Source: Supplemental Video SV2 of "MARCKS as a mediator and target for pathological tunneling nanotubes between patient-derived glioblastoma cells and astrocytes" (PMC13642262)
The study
The authors co-culture human glioblastoma cells with normal human astrocytes (NHAs) and ask whether the protein MARCKS and the kinase PKC affect tunneling nanotubes (TNTs), thin actin-rich tubes that link cells and can carry organelles.

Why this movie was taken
It is the live view of a co-culture under normal conditions, without MED2, a MARCKS effector domain peptide used in a companion movie. JX14 (patient-derived, PTEN-null glioblastoma cells) are magenta and NHAs are green, by the matching figure legend. The methods say NHAs were stained with CellMask Orange Actin Tracking stain; the JX14 label in this movie and the meaning of the red/orange signal are not stated. One panel: a 3D-rendered confocal z-stack (60x) in a bounding box, on Geltrex-coated glass. Stacks were taken every 3 min; the file repeats about four distinct images. Scale bar 2 µm. A small clock at bottom right is not reliably readable.

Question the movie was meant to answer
How do thin protrusions between the two cell types behave over time under normal conditions?

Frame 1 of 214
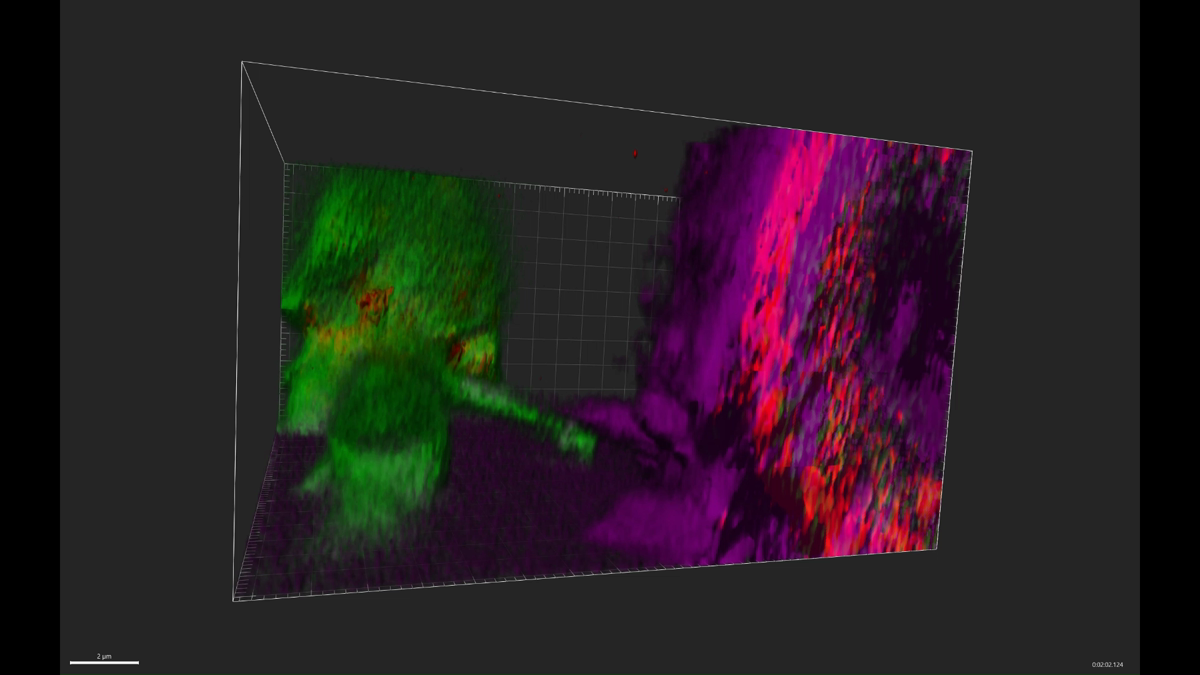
A normal human astrocyte faces a JX14 glioblastoma cell across a gap of a few micrometres, and the astrocyte reaches into it. From its flank runs a straight, thin process, roughly 4 µm long and about 0.4 µm wide at half brightness, with a slightly swollen tip; it leaves the flank above the glass and slopes down toward it. The JX14 cell spreads low, pointed lobes along the glass toward that tip. The tip ends close to these lobes, but I cannot see continuity, so this could be a forming TNT, a filopodium-like probe or a retraction remnant; its width fits any of them.

In other cells, bundled actin supports such processes, and only an open-ended bridge can pass organelles between cytoplasms. MARCKS binds acidic lipids, including PIP2, at the inner membrane through its effector domain, and also crosslinks actin; PKC phosphorylation of that domain lets it leave the membrane for the cytosol (PMC9404745, PMC4607481). That makes it a plausible regulator of protrusion growth. JX14 cells also lack PTEN, which normally removes PIP3, so their membrane signalling is probably altered.

Without MED2, this movie provides the baseline: does the process extend, join or withdraw? A third, unassigned signal is abundant in the JX14 cell and patchy in the astrocyte, including near the process base; alone it does not show transfer.

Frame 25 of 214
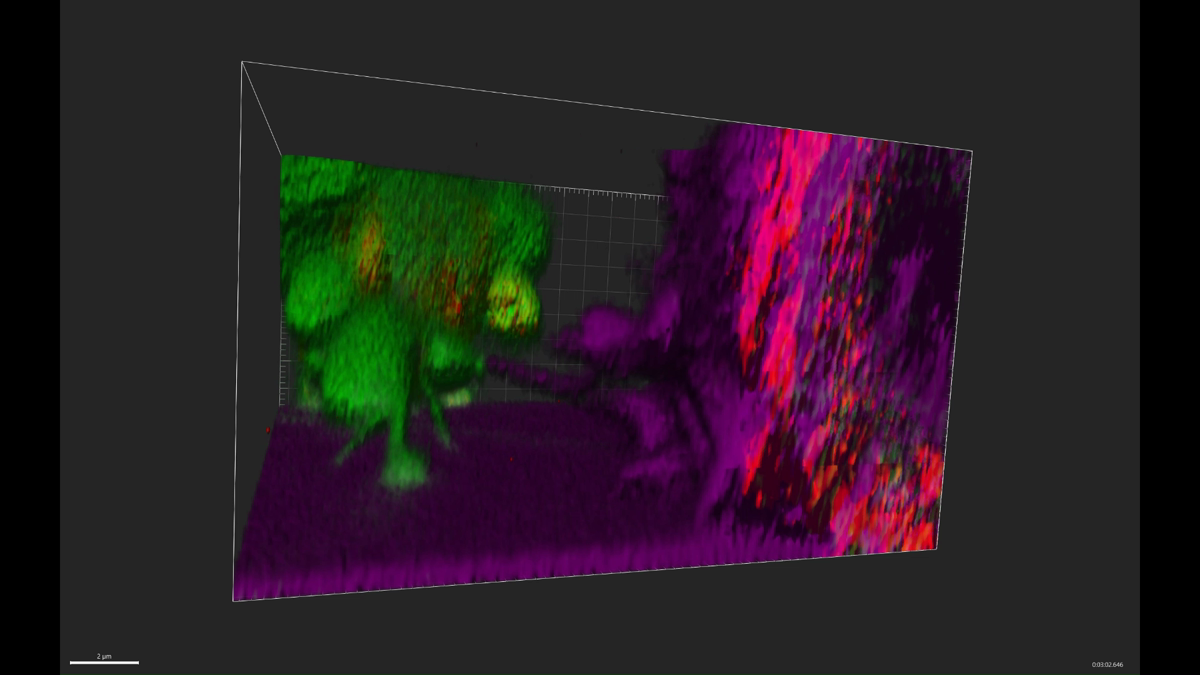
The JX14 cell now does the reaching, three minutes after the previous stack by the movie's clock. It sends a thin, slightly beaded process about 3 µm across the gap, ending at or very near a small astrocyte lobe, and above it a rounded bulge whose frayed tip comes within about half a micrometre of a second lobe, one rich in the unassigned signal. Background is visible beneath the process, so it is raised off the glass, as TNTs usually are in glioblastoma cultures (PMC10931022), but I see no continuity between the cytoplasms: contact is possible, a bridge unproven. Three micrometres within one interval means at least about 1 µm/min on average, plausible for actin-driven filopodia.

The astrocyte's raised process is gone. A very faint, straight astrocyte-labelled line about 4 µm long now lies on the glass with nearly the same course. It may be a collapsed remnant or a retraction fibre left by the process, or an older trail that the first, higher-set stack missed. With one interval I cannot tell whether contact triggered either change.

The astrocyte also holds the substrate differently: its broad skirt has narrowed to a stalk with a flared foot and thin side strands, probably retraction fibres held by remaining adhesions, while rounded lobes bulge above, perhaps from contraction. The stack now starts roughly 1 µm deeper, which exposes more of the stalk and may exaggerate the lift.

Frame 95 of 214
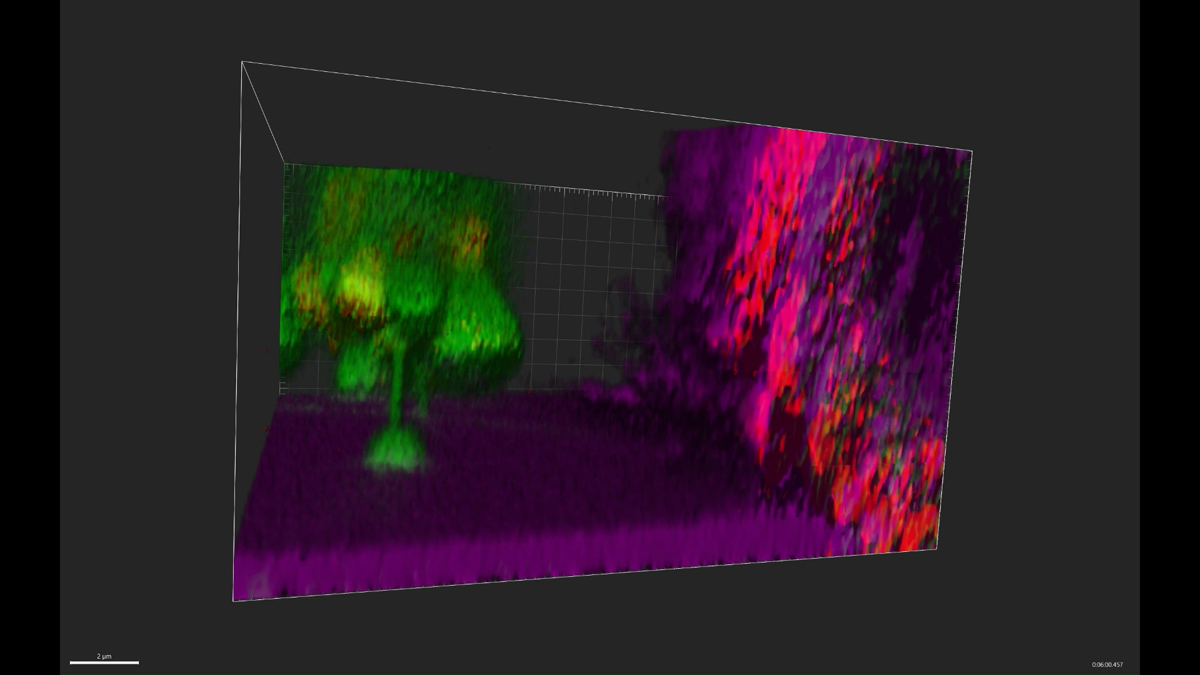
The JX14 cell has lost its reach: the beaded process and rounded bulge are gone, leaving a frilled edge, a few low knobs near the glass and an open gap. Because the process appears in one stack only, with none three minutes before or after, it lasted under six minutes. That favours a short-lived, filopodium-like probe over a stable TNT; TNTs in two glioblastoma lines lasted on average about 40 and 90 minutes, although a few minutes has been reported elsewhere (PMC10931022). Actin disassembly and rearward flow probably pulled it in, since no JX14-labelled remnant is visible on the astrocyte, but breakage or thinning below detection is possible. The stack has shifted slightly deeper again, so the glass haze may hide some low lobes.

The astrocyte stays anchored: relative to the glass its foot holds nearly the same place while widening from about 1.2 to 1.7 µm, and the stalk above it has thinned. The side strands have mostly disappeared, consistent with weaker adhesions releasing and one attachment carrying the load. The faint astrocyte-labelled line on the glass also persists, unlike the raised processes, which suggests it is stuck to the substrate. The lobes above have reshaped, one now bulging toward the gap. The unassigned signal has redistributed within the astrocyte, but nothing shows it crossing between cells.

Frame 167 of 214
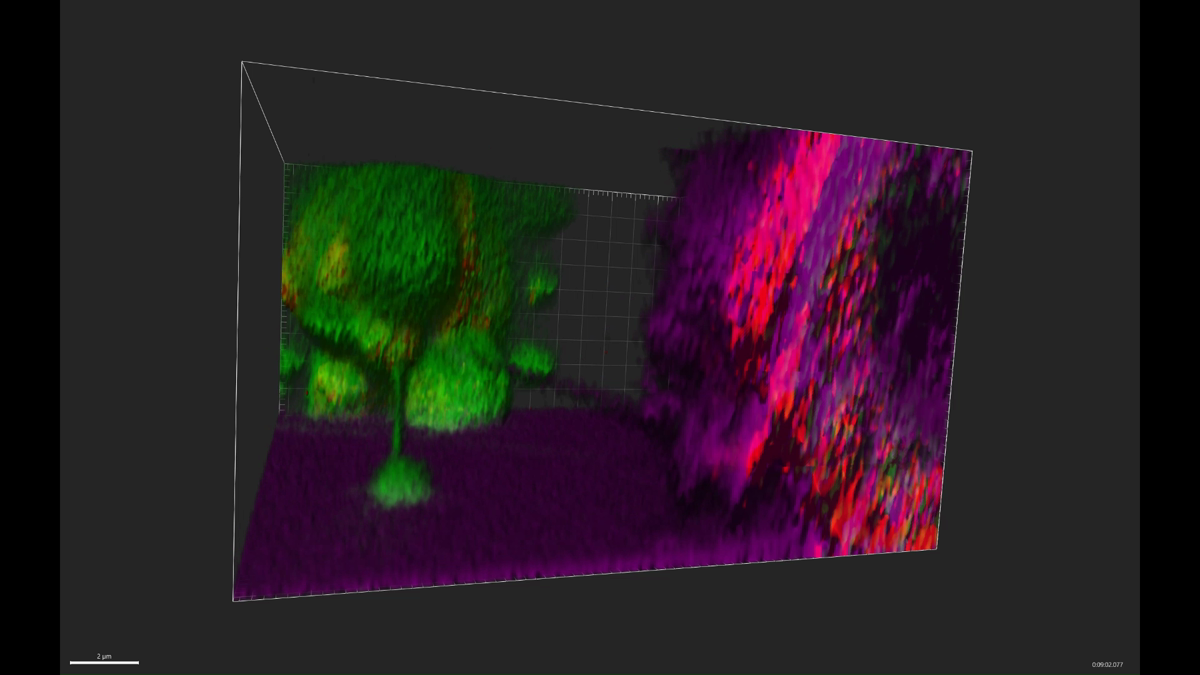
Both cells probe again. The astrocyte's upper flank has advanced about 1.6 µm toward the gap, and two rounded knobs about 1 µm across stand out below it; dim astrocyte label joins both to the flank, so blebs or swollen tips on thin necks are more likely than shed fragments, though blur could add to that link. The JX14 cell has pulled in its frills and shows a steeper face, but from its base a faint strand nearly 3 µm long crosses most of the gap. Its outer half is separate from the glass haze, dimmer than the earlier beaded process, and it ends roughly 0.3 µm below the lower knob. This is another near-contact, too weak to call a bridge.

The astrocyte's foot persists in place, and its stalk is thinner still, nearly half its width six minutes ago, as a retraction fibre under tension might be. The glass plane has moved down in the view, but the lobes beside the stalk have dropped about twice as far and now rest at or close to the glass. The astrocyte is therefore settling back locally rather than steadily detaching. The faint labelled line on the glass is still there.

The unassigned signal forms a streak through the astrocyte, with a little in the upper knob, but no carrier spans the gap. At three-minute sampling, this baseline shows repeated remodelling and probing, not a lasting TNT.

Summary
A normal human astrocyte and a JX14 glioblastoma cell remodel their facing edges and probe the gap between them, without building a visible lasting link. The clock confirms stacks 3 min apart; times are from the first stack, which the clip shows from clock 2:02. At 0 min the astrocyte extends a straight process about 4 µm long toward low JX14 lobes. By 3 min that process is gone, with a faint astrocyte-labelled line on the glass along a similar course, and JX14 reaches back with a beaded process and a rounded bulge, each ending close to an astrocyte lobe. The astrocyte's broad skirt has become a stalk and foot with side strands. By 6 min the JX14 process and bulge are gone and most strands have disappeared. At 9 min the astrocyte flank has advanced with two knobs, and a faint JX14 strand crosses most of the gap toward the lower one; the foot remains on a thinner stalk. Actin assembly and disassembly, with contraction and adhesion turnover, probably drive these changes. MARCKS and PKC could tune them through membrane lipids and actin, but the movie measures neither. Focal drift of roughly 1 µm makes height changes uncertain.

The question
Partly answered. Under normal conditions, both cell types form thin protrusions toward each other, and the two clear ones are short-lived: the astrocyte process is present in frame 1 and absent in frame 25; the JX14 process is present in frame 25 and absent in frame 95, so it lasted under six minutes. The astrocyte's start was not seen. Frame 167 shows a new, fainter JX14 strand whose fate is not recorded. Near-contact occurs in frames 1, 25 and 167, but open-ended continuity and cargo transfer are not shown, so none qualifies as a proven TNT. With one cell pair, four time points and no MED2 comparison here, MARCKS or PKC effects cannot be judged.

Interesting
1. *Reciprocal reaching.* The JX14 process appears near where the astrocyte process had been, and JX14 reaches again at 9 min. Contact might prompt a reply, or both cells may probe independently. Low confidence, few events. Test: image every few seconds with separate membrane labels, and compare reply rates after contact and without it.

2. *A persistent foot and a line on the glass.* The foot keeps its place relative to the glass from 3 to 9 min while side strands vanish and the stalk thins from about 0.4 to 0.2 µm, near the resolution limit. It may be a strong adhesion holding a stretched retraction fibre. The faint line, also present from 3 to 9 min, may be what the first process left behind, or an older trail below the first stack. Persistence is fairly certain, their nature is not. Test: image paxillin or vinculin with actin, start stacks below the glass, and cut the stalk by laser to measure recoil.

3. *Astrocyte-channel specks inside JX14.* Small specks lie deep in the JX14 cell from the first frame and throughout. They could be material acquired earlier, but dye exchange, bleed-through or autofluorescence are at least as likely. Low confidence in transfer. Test: single-label and JX14-only controls, then genetically encoded astrocyte markers, comparing direct co-culture with conditioned medium.

